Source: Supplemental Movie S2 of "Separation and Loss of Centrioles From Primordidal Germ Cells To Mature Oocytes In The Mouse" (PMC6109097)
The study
Mature mammalian oocytes lack centrioles, and when they are lost is unclear. The authors follow tagged centrin-2 (CETN2), a centriole protein, in mouse germ cells from the fetal stage to the mature egg, in fixed and living cells.

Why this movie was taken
It is part of the live imaging, done to check that what is seen in fixed oocytes is not a fixation artifact. One living mouse oocyte overexpresses GFP-CETN2 (grey, inverted, so signal is dark) and mCherry-Plk4 (magenta), used as a marker of the pericentriolar material (PCM), which nucleates microtubules. Left: both signals; right: CETN2 alone, same oocyte. Black arrows point to CETN2 foci. Spindle and chromosomes are not labelled. Spinning disk confocal, 13 frames; stated time step 1 h, stated span nuclear envelope breakdown (NEBD) to metaphase I. No clock or scale bar is visible in the frames seen. No drug treatment is stated for this movie.

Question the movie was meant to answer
Where are the CETN2 foci relative to the PCM as the first meiotic spindle forms?

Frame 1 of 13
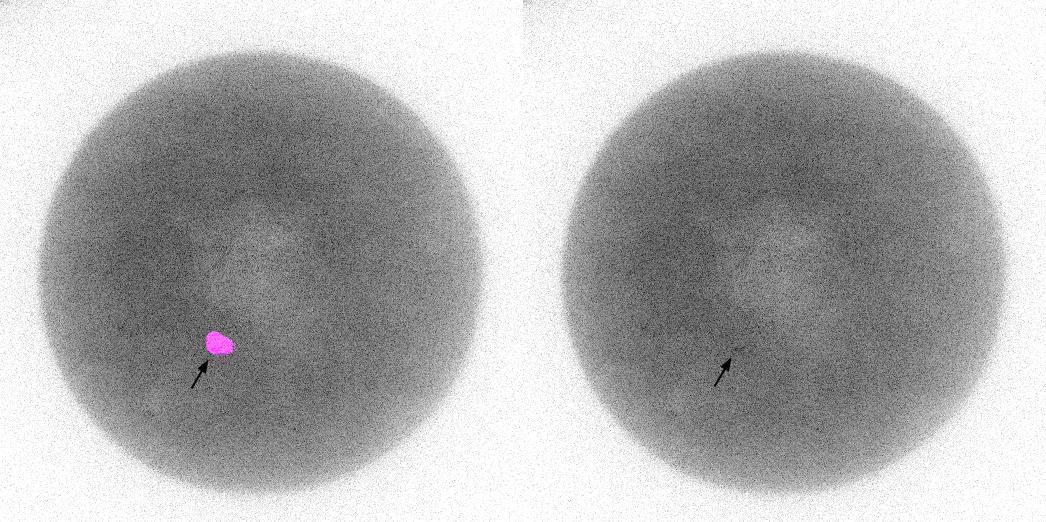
A fully grown mouse oocyte is entering its first meiotic division, in which it must build a bipolar spindle to separate homologous chromosomes. Most animal cells organise spindle poles around a centriole pair embedded in PCM. Mouse oocytes are known instead to use multiple acentriolar microtubule-organising centres, whose PCM is fragmented and dispersed around the chromosomes near NEBD, then clustered into two poles by microtubules and motors. The movie asks whether CETN2, a small calcium-binding protein of the centriole lumen, still forms foci in this material and travels with it.

The PCM is still concentrated here: mCherry-Plk4 marks one compact mass beside a paler, irregular central region, probably where the nucleus is or has just broken down. No sharp nuclear boundary is visible, which fits the stated NEBD start but does not prove it. Most GFP-CETN2 is diffuse through the cytoplasm, as expected for an overexpressed soluble protein, and the arrowed focus at the PCM mass barely rises above it. Such a focus could be a centriole remnant or CETN2 held in PCM without any centriole; light microscopy cannot separate these. Plk4 also drives centriole duplication, so its overexpression could itself affect what forms.

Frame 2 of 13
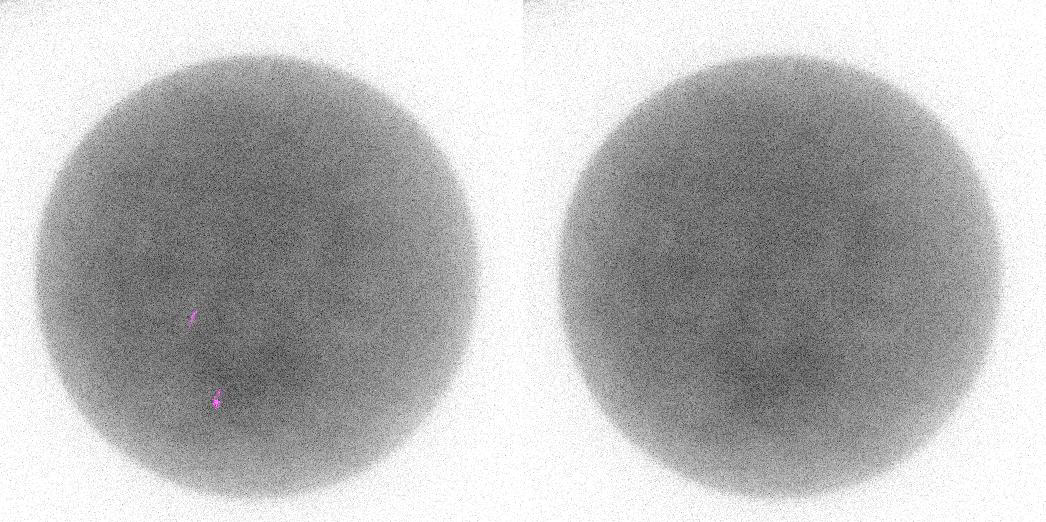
The oocyte has probably finished dissolving its nuclear compartment, and its PCM may be starting to break up. The paler central region has given way to nearly even GFP-CETN2, as expected if cytoplasmic protein has mixed into the former nuclear space, although a shift in focal plane could also hide a nucleus. The compact mCherry-Plk4 mass is no longer in this plane. Two small, slender fragments lie about a fifth of an oocyte diameter apart, one beside the former pale region and one nearer the cortex.

In other mouse oocytes, PLK1 loosens the PCM, dynein stretches it into ribbons along the nuclear envelope, and KIF11 fragments it further after NEBD (PMC4501430). The slender shapes would fit stretched ribbons. The two fragments hold less than a fifth of the original signal, however, so most of the PCM is probably out of plane, and how far it has fragmented cannot be judged here. No CETN2 focus is arrowed or discernible at either fragment; it may have dispersed, left the plane or sunk into the diffuse background.

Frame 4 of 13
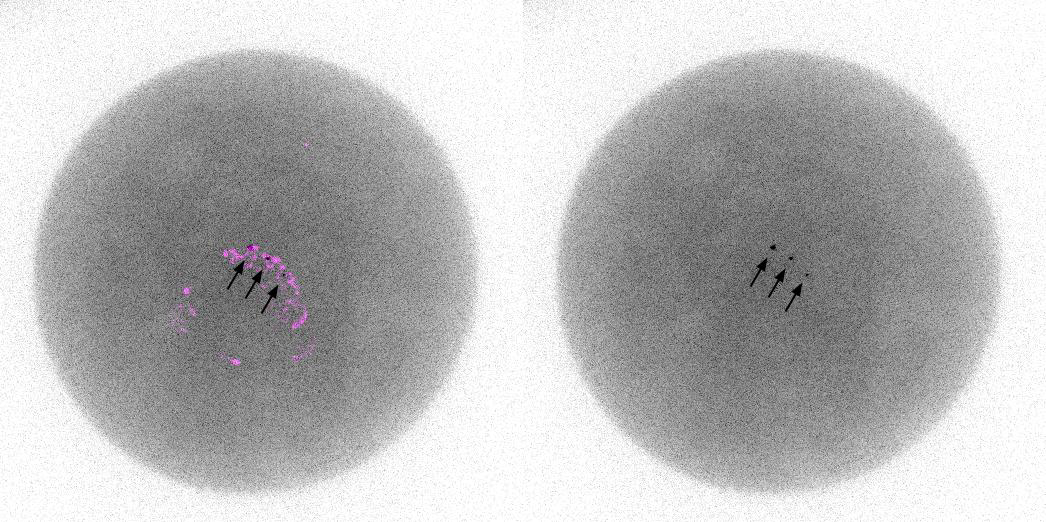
The oocyte is now spreading its PCM around what is probably the chromosome mass, the step before poles form. An hour ago much of the mCherry-Plk4 was still in one large, perforated clump well off the oocyte's centre, with smaller pieces apart from it. It is now a beaded, broken ring almost a third of an oocyte diameter across, densest along the arc opposite the former clump. The main dispersal therefore falls within this hour. Growing microtubules and motors probably drive it, giving many nucleation sites around the chromosomes; neither is labelled.

CETN2 is now clearly focal. Three unequal foci lie along the dense arc, in or against its PCM, while other fragments show none. An hour ago there were also three, two close together in the clump and a larger, ragged one just beside a small fragment. CETN2 foci therefore seem to disperse with the PCM, although hourly sampling cannot match them individually across so large a rearrangement. The patchy distribution argues against CETN2 simply coating all PCM, but does not show that centrioles are present.

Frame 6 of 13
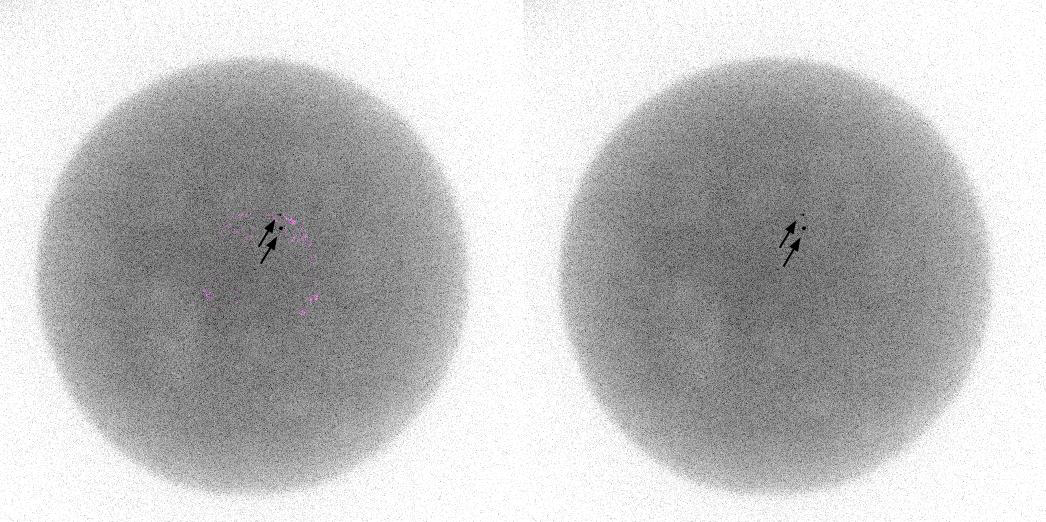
The oocyte still holds its PCM as a shell around the probable chromosome mass rather than in two poles. Over two hours the ring keeps nearly the same width, about 0.3 of an oocyte diameter, but moves from off-centre to the middle of the oocyte, mostly in the first hour, and thins to one faint arc plus a few fragments on the far side. In other mouse oocytes microtubules first form a ball before elongating into a spindle (PMC5797964); a ring without an evident axis would fit that stage. The mCherry-Plk4 signal drops to about a fifth. The brightest CETN2 focus stays almost as strong, so a plane shift alone is a weak explanation; bleaching, Plk4 turnover or PCM too finely dispersed to detect could contribute.

The CETN2 foci travel with the arc. An hour ago three still lay along it, in the same order, spacing and rank of brightness as in frame 4, so they were probably the same three, carried with the recentring PCM. Now two lie close together, the smaller at the arc and the larger just inside it. The third may have joined one of them or left the plane. The larger focus remains sharp where Plk4 is weak, so its CETN2 does not simply follow local Plk4 abundance, strengthening the case for a discrete structure.

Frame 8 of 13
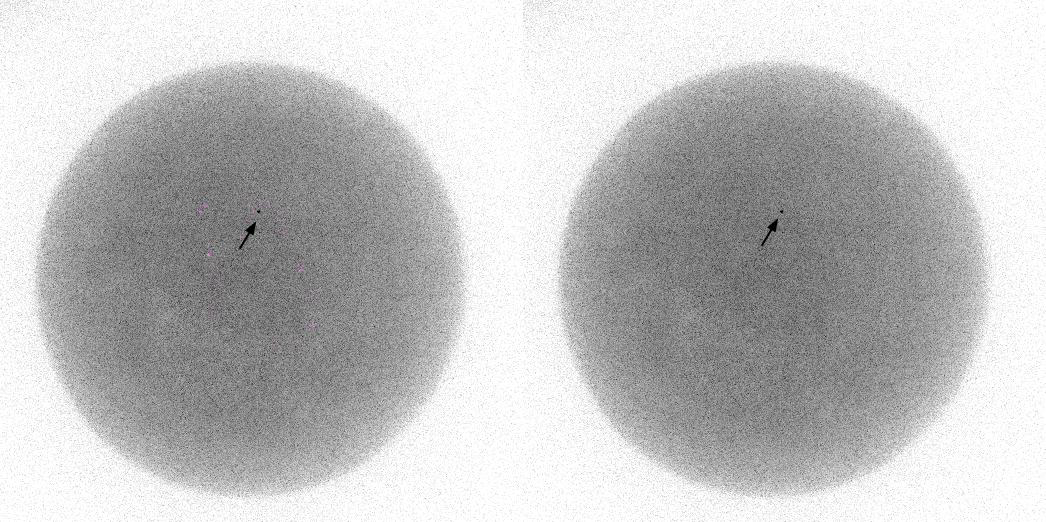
The oocyte still shows no two-pole arrangement of PCM seven hours into the movie, whereas control mouse oocytes usually become bipolar about 3 to 4 hours after NEBD (PMC6168266). Extra Plk4 is not an obvious cause of delay, because Plk4 overexpressed during oocyte growth makes bipolarity come earlier (PMC6168266). This oocyte may be slow for another reason, its poles may lie outside the plane, or its spindle axis may run along the line of sight, so that PCM around it looks like a ring.

An hour ago mCherry-Plk4 still marked patches of the arc and one separate fragment; now only a few faint specks remain, scattered around the same region. The in-plane signal has fallen to about a quarter in this hour, while the CETN2 focus keeps its place and about four-fifths of its contrast. The loss is therefore hard to explain by focus alone. Finer dispersal, bleaching or Plk4 turnover, since active Plk4 tags itself for destruction in other cells (PMC2955731), are all possible. The marker is becoming a poor guide to where PCM lies.

The two CETN2 foci gave way to one, slightly elongated an hour ago at the edge of a PCM patch, now smaller and round. They may have merged, or one may have left the plane. The remaining focus persists with barely detectable Plk4 beside it, again suggesting a discrete structure, though not necessarily a centriole.

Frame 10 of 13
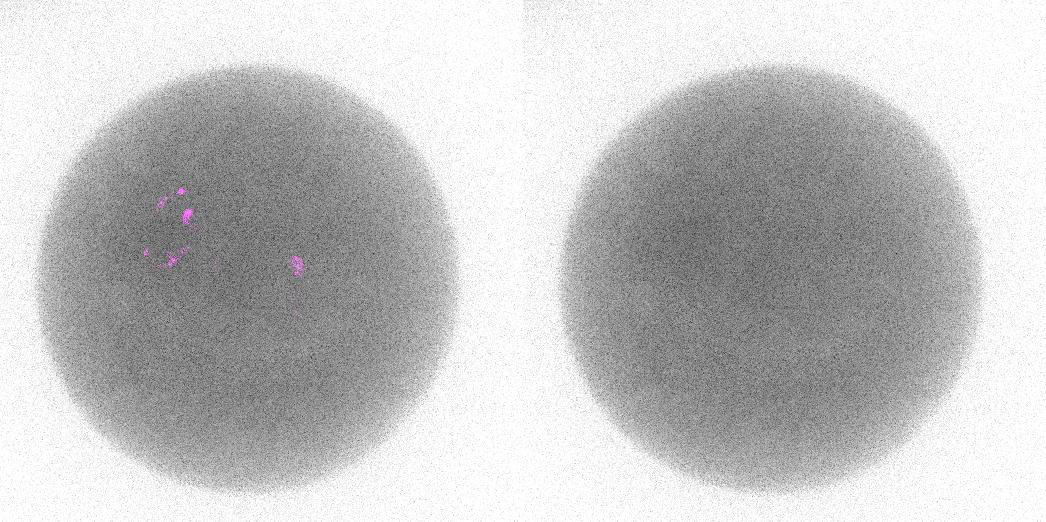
The oocyte now appears to be sorting its PCM into two opposed groups, the first arrangement here that looks like a bipolar meiotic spindle. Scattered mCherry-Plk4 specks were already unevenly split an hour ago. They are now a loose, open ring of fragments facing one compact clump, about a third of an oocyte diameter away. In other mouse oocytes, KIF11 separates microtubule-organising centres (PMC4501430), while the minus-end-directed motor HSET promotes their sorting and clustering into broad, barrel-shaped spindle poles (PMC5797964). The same probably happens here, although no spindle is labelled to confirm the axis.

The in-plane Plk4 signal has risen more than tenfold in two hours, so bleaching cannot explain the earlier fade. Clustering probably concentrates PCM that had been too dispersed to detect, and more of it may also have entered the plane. In another oocyte of this study, the marker likewise dims while PCM is scattered and partly brightens as the poles gather, but by less than here.

No CETN2 focus has been discernible for two frames, even beside bright PCM. It may be out of plane or dispersed, so its place at the poles is unresolved; visible PCM clearly need not carry a detectable focus.

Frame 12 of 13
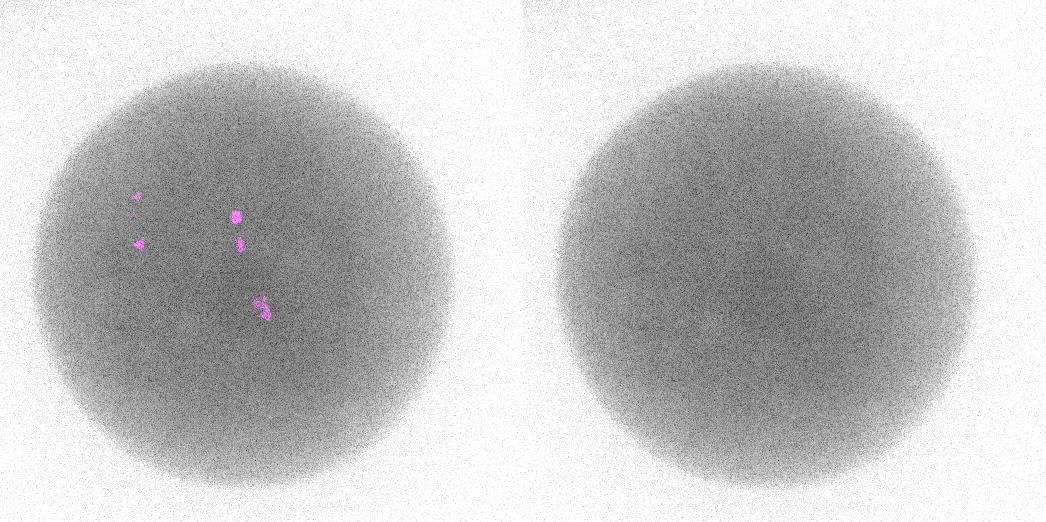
The oocyte keeps its PCM in two unequal groups facing each other along much the same axis as in frame 10, as expected of a broad-poled spindle being completed. An hour ago mCherry-Plk4 was in three sizeable clumps, with faint specks nearer the cortex. Now two compact clumps and a looser, forked one form a row facing two small but brighter fragments, just over a quarter of an oocyte diameter away. The groups have come closer together, mainly because the detectable PCM on the cortical side now lies deeper. Microtubule motors probably align these pieces, but spindle rotation or a plane shift could also rearrange them. The side holding most of the signal has changed since frame 10, so the share seen at each pole probably depends on how much of it lies in the plane and is no measure of pole strength. No polar body is visible, so the first division is not complete.

One tiny CETN2 focus reappeared an hour ago at the edge of a large PCM clump, then was lost again. Its earlier absence was therefore probably a plane effect, although disassembly and reformation are possible. It suggests that a focus can still accompany PCM late in spindle assembly, while most clumps show none.

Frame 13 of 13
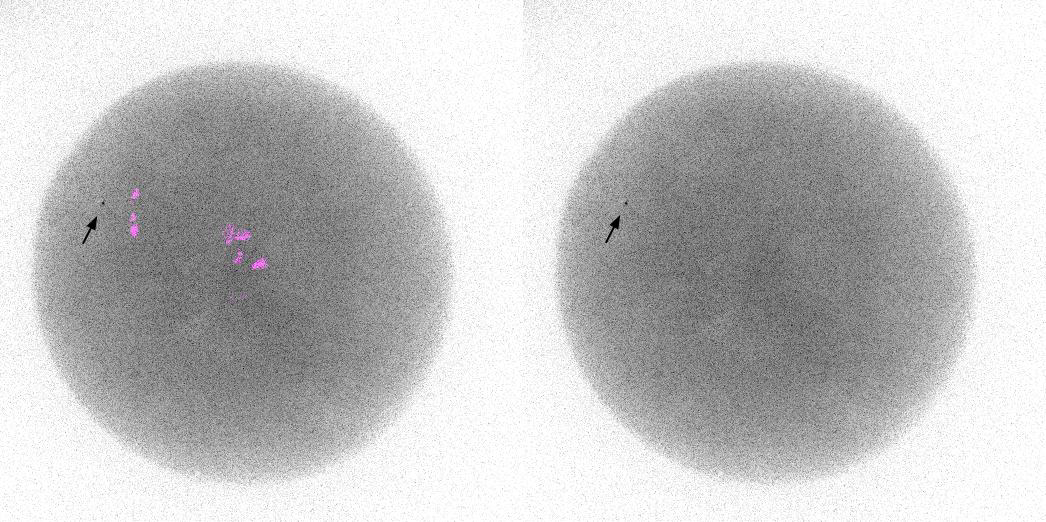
The oocyte is keeping its PCM in two opposed groups, now drawn in more tightly, as expected of a broad-poled spindle approaching metaphase I. The deeper group was a long row an hour ago; it is now four close pieces spread over less than half that width, with faint material beside them. The group nearer the cortex is a short row of three. Dynein and other minus-end-directed motors probably gather each pole without fully fusing its pieces. The groups' separation and axis are nearly unchanged, which fits a spindle of settled length, and no polar body is visible.

A sharp CETN2 focus is back, but on the cortical side of the nearer group, less than a tenth of an oocyte diameter from its PCM. It has no detectable Plk4 of its own, so CETN2 need not stay within marked PCM. In another oocyte of this study, CETN2 dots likewise lay between the nearer pole and the cortex before the polar body formed. The focus may have detached from the pole or belong to a separate cytoplasmic organising centre, known in other mouse oocytes (PMC4501430); associated PCM could also lie out of plane. Its identity as a centriole remains unproven.

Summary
A mouse oocyte builds its first meiotic spindle without a standard centriole pair at each pole. In other work, PCM is broken up around NEBD, spread around the chromosomes, then sorted into two broad poles by microtubules and motors (PMC4501430, PMC5797964). This oocyte showed the corresponding PCM rearrangements, with spindle and chromosomes unlabelled. At 0 h, mCherry-Plk4 marked one compact mass with a barely visible CETN2 focus. At 2 h much of the PCM was still clumped; by 3 h it formed a beaded, broken ring, probably around the chromosomes, with three CETN2 foci along its dense arc. By 4 h the ring had moved to the oocyte's centre, foci included, without shrinking much. Two foci remained at 5 h and one at 6 and 7 h, as in-plane Plk4 signal faded to specks. At 9 h PCM reappeared as two opposed groups, late compared with the 3 to 4 h at which control spindles become bipolar (PMC6168266). The groups were still unequal at 11 h and tighter by 12 h on much the same axis, consistent with an approach to metaphase I. No polar body was seen. The recovery of Plk4 rules out bleaching as the main cause of its fade; dispersal and reclustering, with some change of plane, explain it better.

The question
The movie answers partly. Early, CETN2 foci lie in or against the PCM and spread with it: faintly in frame 1, clearly in frames 3 and 4. Between frames 4 and 5 three foci keep their order, spacing and rank of brightness while the PCM ring recentres, the best evidence that they travel with it. Frame 6 keeps two at the arc, though the larger sits just inside it. By frame 8 one focus has only sparse Plk4 nearby. The poles remain unresolved: frame 10 shows two PCM groups without a detectable focus, frame 11 has one at a clump's edge, and frame 13 has one just outside the nearer group. Most PCM fragments carry no focus. The foci exist in a living oocyte, so fixation did not create them, but overexpression might have.

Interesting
1. Visible CETN2 foci fall from three (2–4 h) to two (5 h) and one (6–7 h), then appear only intermittently. The brightest visible focus keeps nearly the same contrast from 3 to 6 h while Plk4 fades about ninefold, so the two signals are not tied together. The foci may merge, disassemble or leave the plane. Confidence in real loss is low. Full z-stacks every few minutes, with endogenously tagged CETN2, would decide.

2. The last focus lies on the cortical side of the nearer PCM group, without detectable Plk4. Another oocyte of the study shows CETN2 dots in a similar place, and dots then appear in its polar body. The focus could be a remnant released from a pole or part of a cytoplasmic organising centre. The offset is clear in this plane; detachment is a guess. Pericentrin and tubulin labelling, then correlative electron microscopy, could test its identity.

3. The paired PCM groups shift off-centre in one step between 9 and 10 h and go no further by 12 h. This could be the start of spindle migration, which uses actin and formin-2 in other mouse oocytes (PMC6959240). Confidence is low, because a single step without further progress could equally be rotation or a change in which PCM is in the plane. Imaging chromosomes and tubulin in 3D, with and without actin inhibition, would test it.

